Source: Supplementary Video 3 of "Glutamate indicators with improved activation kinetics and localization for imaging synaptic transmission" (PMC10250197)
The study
The authors engineer and test versions of iGluSnFR, a genetically encoded fluorescent glutamate sensor, in purified protein, cultured neurons and mouse cortex, including inputs to layer 4 of the vibrissal (whisker) sensory cortex.

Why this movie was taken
It is part of the imaging of thalamic axons during air-puff whisker stimulation. Virus injected into the VPM thalamus of wild-type mice sparsely labels thalamocortical axons and boutons with iGluSnFR3.v857.PDGFR (grey; brighter when glutamate binds outside the membrane). The mouse is awake and head-fixed, with one whisker left; puffs last 20 ms. Single-plane adaptive-optics two-photon imaging, 350 µm below the pia, field 50 × 25 µm (about 0.1 µm per pixel). Recorded at 247.9 Hz for 60 s, then averaged 60-fold into one 1-s epoch, so each frame is a mean of repeats. Printed clock 0 to 992 ms, about 4 ms per frame (the caption mentions interpolation to 500 Hz). The puff rate (2–30 Hz in the study) and puff times are not given for this movie.

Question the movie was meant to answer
Does the glutamate signal at thalamocortical boutons change during whisker stimulation, and if so, where and with what timing?

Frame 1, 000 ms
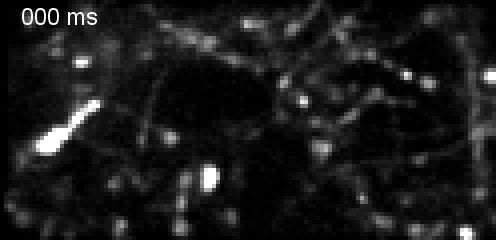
The axons here belong to neurons of the VPM thalamus, which relay whisker touch to layer 4 of the barrel cortex. Each axon carries swellings, the boutons, where an arriving spike opens calcium channels and vesicles can release glutamate onto cortical neurons. In cortex generally, diffusion and astrocyte transporters then clear it within milliseconds. iGluSnFR3, held on the outer face of the axon membrane by its PDGFR anchor, brightens as it binds this glutamate, so it reports transmitter outside the bouton rather than the spike itself. The experiment asks whether puffs to the one remaining whisker drive release, at which boutons and how reliably in time; averaging 60 repeats favours release locked to the stimulus.

At the start of the epoch, sparse axons cross the plane as thin processes beaded with roughly micrometre-wide spots, probably boutons, though some could be axons passing through the plane. In the close-up, one axon carries several in a row. The dark gap about 10 µm wide among the axons is probably an unlabelled cell body. One thick segment is far brighter than the rest, but a single frame cannot separate high sensor expression from high glutamate. The spots therefore give only a starting level, and with puff times unknown, it may not be true rest.

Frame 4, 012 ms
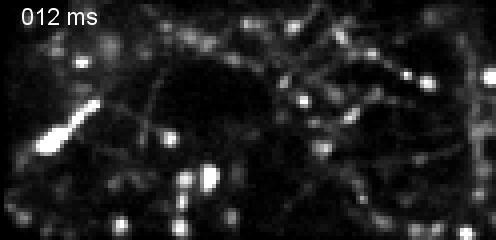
Many VPM boutons are now releasing glutamate within a few milliseconds of each other, most probably because a puff-evoked volley of spikes has reached layer 4. iGluSnFR3 is already rising at 4 ms in the chain of beads and the rounded bouton below the presumed cell body, and on the oblique axon; it is much brighter at 8 ms and brighter still at 12 ms. The row on one axon rises too, although its second and terminal boutons have barely begun at 4 ms.

The thin shafts between boutons stay dim and nothing shifts position, which argues against tissue movement and supports calling these swellings boutons. Other spots, including those along the cell's upper border, barely change so far; their axons may be late, not driven, or release little. The brightest structures are saturated and cannot be judged. The gradual climb in this 60-repeat mean probably blends spike-time jitter with continued release: in awake mice, first spikes of VPM neurons after a whisker puff vary by about 10 ms (PMC11978071). Without puff times the movie gives no latency.

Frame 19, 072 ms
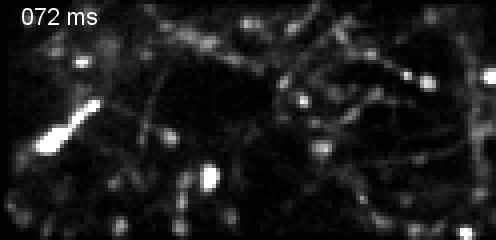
The VPM boutons have finished one burst of release, and the glutamate signal is now falling back. The burst is synchronized only to within roughly 10 ms: iGluSnFR3 crests first in the chain below the presumed cell body, by about 16 ms, then near 20–24 ms in the rounded bouton and the oblique responder, and near 24–28 ms in the row's second and terminal boutons. The cell's upper border responds last: two swellings there brighten clearly by 24–28 ms, while the rest of that axon changes little. Such offsets could reflect axons of different VPM neurons firing at different delays; line-by-line scanning can add at most one 4-ms frame.

Most responders lose half their signal within 20–30 ms of the crest and are close to their starting level at 72 ms. Free glutamate probably disappears sooner; the tail likely reflects slow unbinding from the sensor plus late or jittered spikes across the 60 repeats.

The row's large terminal bouton looks brightest and longest-lasting, but its centre is clipped. Its unclipped rim halves by about 56 ms, as the second bouton does, so it probably releases more rather than for longer, while its small neighbour barely changes. No second rise appears by 72 ms, so if every puff evokes release, puffs come less often than about 15 Hz.

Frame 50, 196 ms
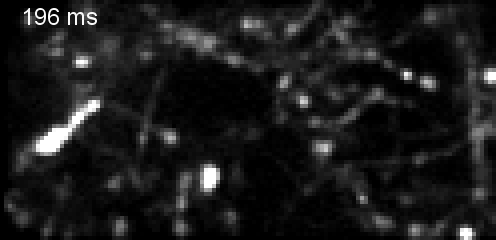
The VPM boutons have returned to rest: the last of the evoked glutamate signal drains away, and no new synchronized release follows. Most boutons lose their remaining signal by about 100 ms and then show only frame-to-frame flicker. The large terminal bouton still stands well above rest at 72 ms and keeps dimming until about 112–136 ms. Its clipped crest makes that recovery look slower than it is: its unclipped rim fades at much the same pace as the row's second bouton, so there is no need to suppose slower clearance or prolonged release there.

Its small neighbour stays steady and now outshines it, so resting brightness does not predict response; that steady signal probably reflects sensor density more than glutamate. Bleaching is an unlikely cause of the decay, since neighbouring structures on the same axon do not fade with it.

With no second rise by 196 ms, puffs that each drive release must come below about 5 Hz, tightening the earlier limit. Unsynchronized spontaneous release could still occur here, because averaging would dilute it.

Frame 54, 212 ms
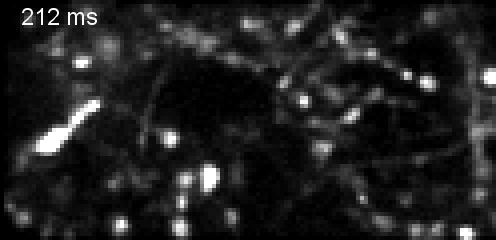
A second volley is now driving glutamate release at the VPM boutons, about 200 ms after the first. iGluSnFR3 begins to rise at 200 ms in the chain of beads below the presumed cell body and in the oblique responder, is clearly up at several sites by 204 ms, and climbs through 208 and 212 ms without yet showing a peak. The same sites respond, including the rounded bouton below the cell body and the row on one axon, which suggests the same axons are recruited again. The order also repeats: the chain leads, the upper end of the row follows, and its second and terminal boutons lag by several milliseconds.

On an oblique axon beyond the cell body, one spot emerges from a fairly even shaft, so release there is local. Along the cell's upper border one swelling is just starting to brighten and the others have not, much as at this stage of the first cycle, when they responded late.

The repeat at matching delay fits puffs at about 5 Hz. The small neighbour of the terminal bouton shows no rise yet.

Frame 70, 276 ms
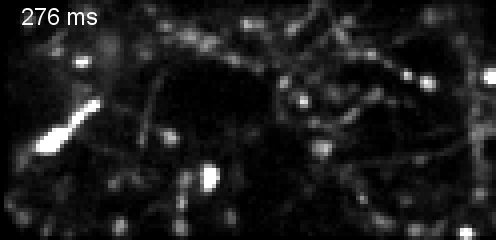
The VPM boutons have completed a second cycle of release and clearance, closely repeating the first. The chain below the presumed cell body crests near 216 ms, and the other responders mostly at 220–228 ms, about 200 ms after their first maxima. Many are already weaker by 232–244 ms, then fade more slowly until most approach rest at 276 ms. The similar time course strengthens the case for stimulus-locked volleys at about 5 Hz.

On the oblique axon, the responding spot fades almost to the level of its shaft, which stays visible throughout. The sensor therefore remains on the membrane while local glutamate falls, as diffusion and uptake would produce. The axon along the cell's upper border responds again, but late and only in part: one swelling starts about 10 ms after the chain and is brightest near 232 ms, while its neighbours nearer the middle of the cell scarcely change. A repeat at the same delay makes this a real, late input, perhaps from a VPM neuron with a longer latency.

No obvious weakening from the first cycle is seen. If puffs ran continuously, the averaged epoch would also hide depression early in the train.

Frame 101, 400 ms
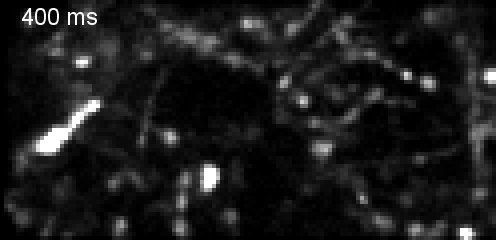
The VPM boutons are resting between volleys for nearly all of this interval: the last of the second glutamate signal fades and no synchronized release replaces it. The row's large terminal bouton dims until about 316 ms and then stays nearly level, while most others, including the rounded bouton below the presumed cell body, lose a little more signal by about 300 ms. The terminal bouton's apparent lag again follows from its clipped crest, since its unclipped rim fades with the rest of the row. Its small neighbour once more outshines it at rest.

After that the boutons and shafts show only flicker. The signal therefore settles well before the next expected volley, with no obvious build-up of glutamate from one cycle to the next, as clearance faster than the stimulus interval would predict.

At 400 ms the chain of beads, the earliest site in both previous cycles, already stands slightly above rest. That small step matches the start of the second volley at 200 ms and fits puffs at about 5 Hz, although a single frame cannot prove that a third volley has begun.

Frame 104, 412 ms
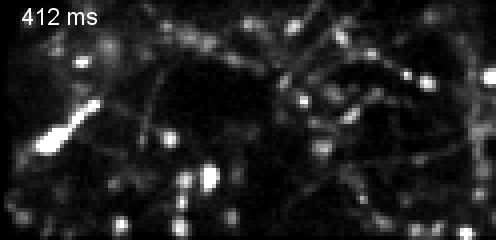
A third volley is now driving glutamate release at the VPM boutons, on the schedule predicted by puffs at about 5 Hz. iGluSnFR3 is just leaving rest at 400 ms, is up at many sites by 404 ms, and climbs clearly through 408 and 412 ms. The start again comes about 200 ms after the previous one, so spike timing in this pathway is probably tightly locked to the whisker stimulus.

The same sites lead: the chain of beads, then the rounded bouton below the presumed cell body, the oblique responder and the upper end of the row. The row's second and terminal boutons rise a few milliseconds later, as before. On the oblique axon, one bouton brightens strongly while a swelling about 3 µm along what looks like the same process does not. If they share an axon, release differs between sites, though the second swelling could be a non-releasing varicosity. Along the cell's upper border, one swelling is beginning to brighten and the late responder is still near rest at 412 ms, as at the same delay in the second cycle.

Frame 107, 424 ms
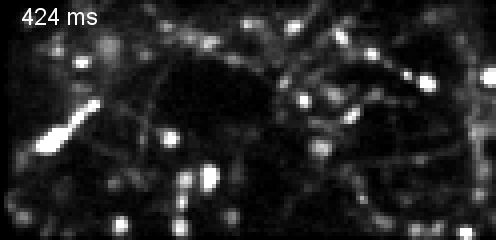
The third volley of glutamate release is at or near its crest at the VPM boutons, and the sites reach it in order. The chain below the presumed cell body levels off by 416–420 ms and is starting to fade by 424 ms; the row's upper and second boutons gain until 420 ms and then level; the oblique responder still gains slightly; and the large terminal bouton keeps strengthening while clipping hides any further gain. This levelling probably means that late or jittered release across the repeats is now nearly balanced by glutamate clearance and unbinding from the sensor.

On the oblique process the responding bouton gains about a quarter over this interval while the neighbouring swelling stays within its flicker, so the signal remains local rather than spreading along the membrane. The terminal bouton's small neighbour also stays nearly level.

One swelling along the cell's upper border brightens by almost half between 412 and 424 ms, far more than flicker, while most of that axon hardly changes. This site is driven too, roughly 10 ms later than the chain, probably by a different VPM neuron or a longer-latency spike.

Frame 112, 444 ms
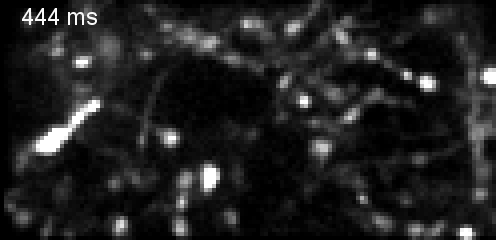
The VPM boutons have passed the crest of the third volley, and glutamate clearance now outpaces release. iGluSnFR3 is already lower at 428 ms in the chain and on the oblique process, changes little there in the row, then fades step by step through 444 ms at the upper boutons of the row, the responding bouton on the oblique process and the rounded bouton below the presumed cell body. This fall confirms maxima near 416–424 ms at most sites, about 200 ms after the second, so the volleys repeat with closely similar timing.

Recovery is incomplete and uneven. The row's large terminal bouton shrinks only slightly because its centre is still clipped, while its small neighbour changes little. The swelling beside the oblique bouton also holds nearly level, so the loss is local to releasing sites rather than bleaching or a focus shift. The gradual decline probably mixes sensor unbinding with the last jittered release.

The late swelling on the cell's upper border is the last to turn: it holds most of its gain through 444 ms while earlier sites have lost nearly half of theirs, as a later start would predict.

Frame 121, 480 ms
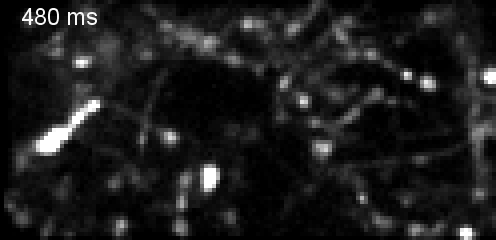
The VPM boutons are completing the third cycle: little synchronized release remains, and the evoked glutamate signal drains toward rest. The responding bouton on the oblique process dims most between 444 and about 464 ms, then more slowly until it barely stands out from its shaft. The upper bouton of the row and the rounded bouton below the presumed cell body fade over a similar period, much as in the second cycle, and the late swelling on the cell's upper border fades with them.

The oblique process's neighbouring swelling holds nearly level and now roughly matches the responder, so the two have similar resting signals but differ in evoked release. The row's large terminal bouton comes out of clipping last while its small neighbour stays bright; its unclipped rim has been falling in step with the row's second bouton, so this delay belongs to the display range rather than to the synapse.

No separate second peak appears. In other work, some VPM neurons fire at both the onset and offset of whisker deflection; after a 20-ms puff, offset spikes could be hidden in the crest or early decay, and this average cannot separate them.

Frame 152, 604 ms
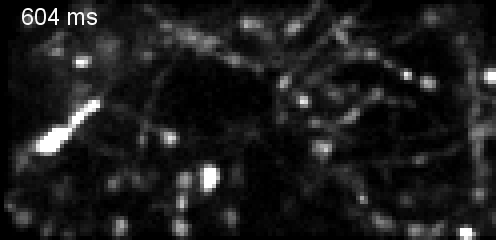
The VPM boutons rest between volleys for most of this interval, and a fourth round of glutamate release is starting at its end. Most of the last evoked signal fades by about 500 ms, apart from the large terminal bouton, which dims a little longer; iGluSnFR3 then shows only flicker through 592 ms. No stray synchronized release or rising baseline appears, so glutamate clearance again outpaces the stimulus cycle.

The beads of the chain below the presumed cell body and the oblique responder step up at 600 ms, and by 604 ms they and the rounded bouton are well above anything in the preceding quiet, while the thin shaft beside the rounded bouton is no brighter. A gain confined to swellings, while non-responding structures keep their shape and place, indicates release rather than a focus shift. The timing agrees: earlier volleys also began in the chain just at the 200-ms mark, so these boutons are again the first to report a roughly 5 Hz puff. They may belong to a VPM neuron with a short latency.

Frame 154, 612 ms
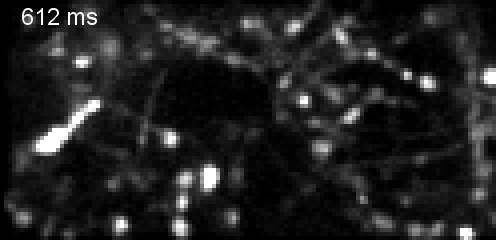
The fourth volley is now driving glutamate release across the VPM boutons. iGluSnFR3 climbs through 608 and 612 ms at the upper boutons of the row, the responding bouton on the oblique process and the chain and rounded bouton below the presumed cell body, with no peak yet. This is again about 200 ms after the previous start, as expected for puffs at about 5 Hz.

The row's uppermost bouton gains strongly by 608 ms, while the second and the large terminal bouton gain mostly by 612 ms. The same lag of about 4 ms appeared in each earlier cycle, so it is not flicker. A spike should cover the few micrometres between them in far less than one frame, so conduction along one axon cannot explain it. The uppermost bouton may sit on a different axon from the other two, driven by a neuron with a shorter latency, or its release may be better timed.

The terminal bouton's small neighbour and the oblique process's second swelling do not rise, so release is selective at the same sites. The late swelling on the cell's upper border is still near rest.

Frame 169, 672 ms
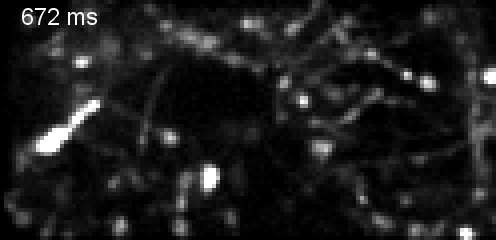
The VPM boutons complete the crest of the fourth glutamate volley and clear most of it. The chain below the presumed cell body crests near 616–620 ms and the rest of the sharp boutons mostly near 624 ms, about 200 ms after the third maximum. All are weaker by 632–640 ms, then decline more slowly to 672 ms. The late swelling on the cell's upper border peaks last, near 628 ms, and fades with them.

Release again proves local. The oblique responder fades almost into its shaft, while the swelling about 3 µm away stays within its flicker through both rise and fall, which glutamate spreading from the active site would not explain. In the chain, the top bead loses most of its contrast and the shaft persists, so the membrane sensor remains while glutamate leaves.

The row's large terminal bouton stays clipped longest and only now dims clearly. Its unclipped rim, however, is half recovered by about 652 ms, as is the row's second bouton, so the display limit rather than prolonged release accounts for its slow look. A larger true response at this bouton is the likely reason it clips.

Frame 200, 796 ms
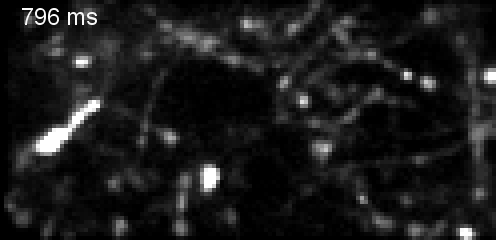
The VPM boutons rest again after the fourth volley: the last evoked glutamate signal fades and no further synchronized release appears by 796 ms. The row's large terminal bouton dims mostly between 672 and about 712 ms, then changes little, and its small neighbour again outshines it. The row's upper boutons, the oblique responder and the rounded bouton below the presumed cell body each lose a little more signal over the same 40 ms, so the sites finish recovering together, roughly 90 ms after the maximum. The swelling beside the oblique responder shows only flicker.

The sites return to the same resting levels each time, so glutamate appears to be cleared fully between volleys. That similarity says little about adaptation, however. Lemniscal thalamocortical synapses depress when stimulated from rest but behave variably during ongoing stimulation (PMC4763074). If 5 Hz puffs ran throughout the recording, each position in this folded second would average early and late puffs almost equally, so the cycles should match even if release weakened along the train. A fifth volley would be expected to begin near 800 ms.

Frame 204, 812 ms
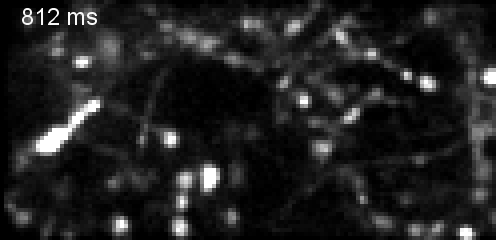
The fifth volley is now driving glutamate release at the VPM boutons, on the schedule set by the first four. iGluSnFR3 steps just above rest at 800 ms in the chain of beads below the presumed cell body, rises by 804 ms there and in the oblique responder, and by 808–812 ms in the rounded bouton at the cell's lower edge and the row, with no clear peak yet. Five starts spaced 200 ms apart fill the second, as 5 Hz puffs would.

The chain's beads stand out from their connecting shaft as they brighten, so glutamate rises mainly at the swellings. The terminal bouton's small neighbour again barely changes, and the late swelling on the cell's upper border is only beginning to rise at 812 ms.

Two faint, blurred patches, one beside the chain's saturated neighbour and one above the brightest segment, also brighten. The first rises with the chain and the second a few milliseconds later, in the order they kept in earlier cycles. They are probably responding boutons just out of focus, though glutamate spreading onto nearby labelled membrane could contribute.

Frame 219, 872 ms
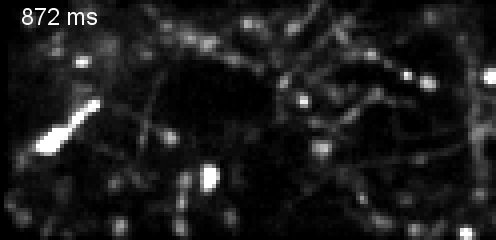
The VPM boutons pass the crest of the fifth glutamate volley and clear most of it, so each of the five volleys in this folded second has been followed by clearance. The chain below the presumed cell body crests near 816 ms and the row near 824 ms, about 200 ms after the fourth maximum. By 832 ms the signal is weaker at the row's upper bouton and the oblique responder, and it keeps falling through 864 ms. The late swelling on the cell's upper border crests only near 824–828 ms and declines more slowly.

The oblique responder sinks almost into its shaft while the neighbouring swelling holds level, which again ties the transient to release sites. The row's large terminal bouton leaves clipping only after about 840 ms, and its small neighbour then outshines it.

The two blurred patches noted at 812 ms fade with the sharp boutons, as does another beside the oblique axon. That third patch rose about 3 ms after the oblique responder and nearly as strongly, so it is more likely an out-of-focus bouton with its own timing than spillover from its neighbour, although spillover is not excluded. Such brief, repeated release would probably give layer 4 neurons a separate, well-timed input for each puff.

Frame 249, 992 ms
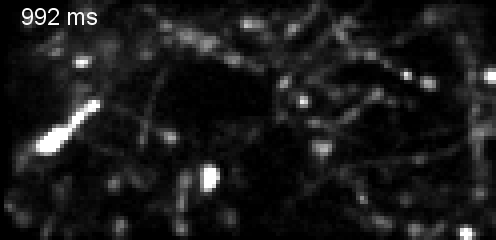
The VPM boutons return to rest after the fifth volley, as the last evoked glutamate is cleared and no synchronized release follows by 992 ms. iGluSnFR3 falls at the row's upper bouton mostly by about 892 ms. The large terminal bouton dims slightly until roughly 912–952 ms, while its small neighbour stays bright. In the chain below the presumed cell body, the beads lose most of their extra contrast over their shaft, so the resting sensor again outlines axon membrane more than active sites.

Because the epoch is folded, this quiet should lead back into the rise already under way at 0–4 ms. Glutamate at a subset of boutons therefore rises five times per second, crests 16–28 ms after the earliest onset depending on the site, loses half its gain in another 20–30 ms and largely clears within about 60–90 ms of the crest, most probably following 5 Hz puffs. Non-responding swellings may lack whisker drive or release too little to detect. The average cannot show how reliably each bouton releases on single puffs, and without puff times or an unstimulated control, latency and whisker dependence remain inferred.

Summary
VPM thalamic axons carry whisker signals to layer 4, and spikes make their boutons release glutamate. Surface-anchored iGluSnFR3 reports that glutamate outside the membrane. Over this folded second, a subset of boutons brightened five times, starting near 0, 200, 400, 600 and 800 ms. The sites kept a reproducible order: the chain below the presumed cell body reached half its rise about 6 ms into each cycle, the rounded bouton and oblique responder at about 8 ms, the row's second bouton at about 13 ms, and a late swelling on the cell's upper border at about 19 ms. Crests came 16–28 ms into each cycle; half the gain was lost 20–30 ms later, and most sites were near rest 60–90 ms after the crest, with no build-up between cycles. The decline probably mixes glutamate clearance, sensor unbinding and spike jitter across the 60 repeats. Shafts, several swellings and most of the upper-border axon showed little response, so release was local and selective. Resting brightness did not predict which boutons responded. Similar cycles do not rule out depression, because folding would average early and late puffs together.

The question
Mostly answered for where and when, not for why. Glutamate at a subset of boutons clearly rises and falls at 5 Hz. Examples are the row ending in the large terminal bouton, the oblique responder, the rounded bouton below the presumed cell body, the chain beneath it and, weakly and late, two swellings on the cell's upper border. They are mostly brighter at 212 ms than at 992 ms, with the upper border catching up by 224 ms, and are mostly recovered at 672 ms. Activity not locked to the fold should average out, so puffs at 5 Hz are the likely driver; the companion movie of layer 4 spines during whisker stimulation, folded the same way, also brightens five times per second. In other work on awake mice, 24 of 43 VPM neurons responded to single-whisker puffs, with first spikes at 15 ± 2 ms and about 10 ms of jitter (PMC11978071), which would fit both the silent sites and the gradual rise. Puff times and an unstimulated control are missing, so latency, whisker dependence and single-puff reliability remain unknown.

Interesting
First, swellings that seem to share an axon respond differently: the oblique responder more than doubles while its neighbour about 3 µm away does not change, and the terminal bouton outgains its small neighbour. Release probability may differ between boutons, as it does along single axons in culture (PMC11063817), or some swellings may lack active zones. I am confident of the difference, less of the shared axon. Volume imaging with presynaptic calcium, then electron microscopy, could test this.

Second, the sites start at different times, and the order repeats in all five cycles. The spread of about 14 ms exceeds what line scanning within a 4-ms frame could produce. Even within the row, the uppermost bouton leads the second by about 4 ms, too long for conduction over a few micrometres, so they may belong to different axons. The likely cause is VPM neurons with different latencies; confidence is moderate. Tracing the axons and reading single trials would test it. The terminal bouton's apparently slow recovery, by contrast, comes from clipping: its unclipped rim halves about 28 ms after its crest, like the row's second bouton.

Third, blurred patches beside sharp axons brighten and fade with the boutons. One beside the oblique responder rises about 3 ms later and nearly as strongly, which favours out-of-focus boutons over spillover; confidence is low to moderate. Imaging adjacent planes could locate their source, and sensor expressed in layer 4 neurons could show whether glutamate reaches neighbouring membranes.

